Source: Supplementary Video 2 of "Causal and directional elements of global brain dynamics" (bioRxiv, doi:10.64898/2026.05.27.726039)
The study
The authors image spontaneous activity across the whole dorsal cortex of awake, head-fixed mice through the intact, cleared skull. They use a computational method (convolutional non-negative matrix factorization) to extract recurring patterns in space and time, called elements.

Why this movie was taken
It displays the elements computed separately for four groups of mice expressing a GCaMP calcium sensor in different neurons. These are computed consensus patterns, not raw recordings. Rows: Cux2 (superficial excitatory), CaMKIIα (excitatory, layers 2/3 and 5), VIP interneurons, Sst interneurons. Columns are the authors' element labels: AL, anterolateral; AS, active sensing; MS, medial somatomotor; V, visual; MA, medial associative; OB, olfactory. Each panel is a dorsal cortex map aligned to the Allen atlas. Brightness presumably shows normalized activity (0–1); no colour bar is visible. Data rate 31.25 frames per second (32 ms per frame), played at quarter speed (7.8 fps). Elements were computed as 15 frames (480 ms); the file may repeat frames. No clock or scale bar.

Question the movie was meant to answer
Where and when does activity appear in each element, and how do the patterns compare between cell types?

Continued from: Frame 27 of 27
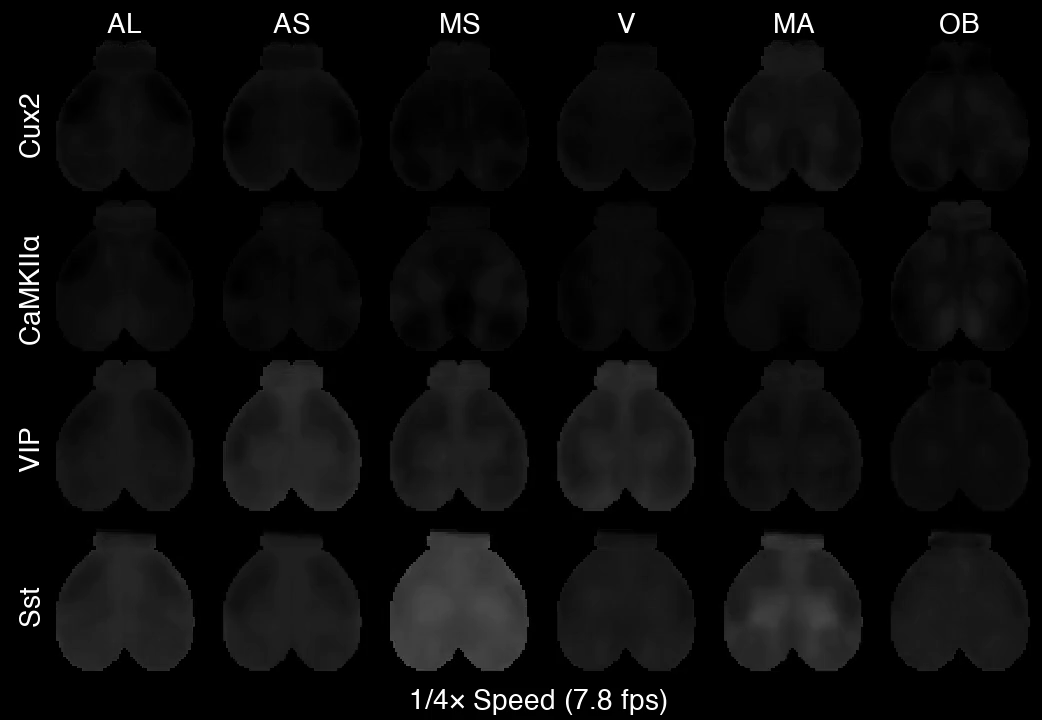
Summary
The awake mouse cortex activates in recurring bilateral motifs, probably through shared thalamic and callosal input, local recurrent excitation and inhibition that limits spread. Frames 1–12 are a title card; frames 13–27 are the 15 steps of one element, about 450 ms at 32 ms per step. Most populations start near quiet (frame 13), and by about 100 ms (frame 16) they rise: VIP cells are already near maximum in AL, while visual, presumed limb and midline areas strengthen in all classes. Around 220 ms (frame 20) most motifs are near peak: excitatory cells fill AL, the olfactory bulb is maximal in OB, and activity in AS has moved from lateral toward frontal cortex. By about 320 ms (frame 23) most fade, first where they began, as calcium clears after firing drops; VIP in V and Sst in MA and MS persist. At about 450 ms (frame 27) the cortex is nearly quiet.

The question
Largely answered for place and order. AL occupies anterolateral cortex, AS lateral plus frontal patches, MS paired somatomotor patches, V posterior-lateral cortex, MA the posterior midline and OB the bulb, and most territories are shared by all four classes (frames 16 and 20). Within AL, AS and V the order is shared too: AL fills from posterolateral to anteromedial, AS from lateral to frontal, and V drifts from anterolateral to posteromedial visual cortex, each emptying in the same order. MS has no order common to all classes; in CaMKIIα mice a medial frontal strip rises and fades before the limb patches. Sst in MS and CaMKIIα in OB spread cortex-wide. Interneuron activity is broader in V and somewhat in AL, but Cux2 activity in MA is as wide as VIP's. Timing between classes stays unsettled, because these are different mice with separately aligned, normalized motifs, the brightest areas saturate, and sensor kinetics may differ.

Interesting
First, AS runs from lateral to frontal cortex in every class. During the rise (frame 16) frontal activity is 40–70% of lateral; when the lateral patches have faded back to the same level (frames 21–22) the frontal pair equals or exceeds them. This could be flow from whisker sensory to motor cortex. The study's Supplementary Video 3 agrees: optogenetic stimulation of the lateral site is followed by frontal activity. Fairly sure of the order, moderately sure of the cause. Silencing whisker sensory cortex while imaging frontal cortex and filming whiskers would test it.

Second, Sst cells in MS are active almost cortex-wide from frame 13 through 26, around stronger limb patches, and the olfactory bulb takes part. Arousal or movement could drive this; in other work Sst cells in visual cortex respond to running during visual stimulation but hardly in darkness (PMC5030095). Blood flow or motion could mimic it, since activity-independent GFP also changes with running (PMC12119086). Low confidence in a neural cause; pupil and running records, GFP control mice and two-photon imaging of Sst cells would help.

Third, faint paired patches, probably in somatosensory cortex, appear in Cux2 and VIP mice in OB at frame 16, before the bulb peaks. Sniffing may be coupled to body movement. Low confidence, because another motif could leak in. Recording breathing and limb movement, then aligning raw data to inhalation, would test it.

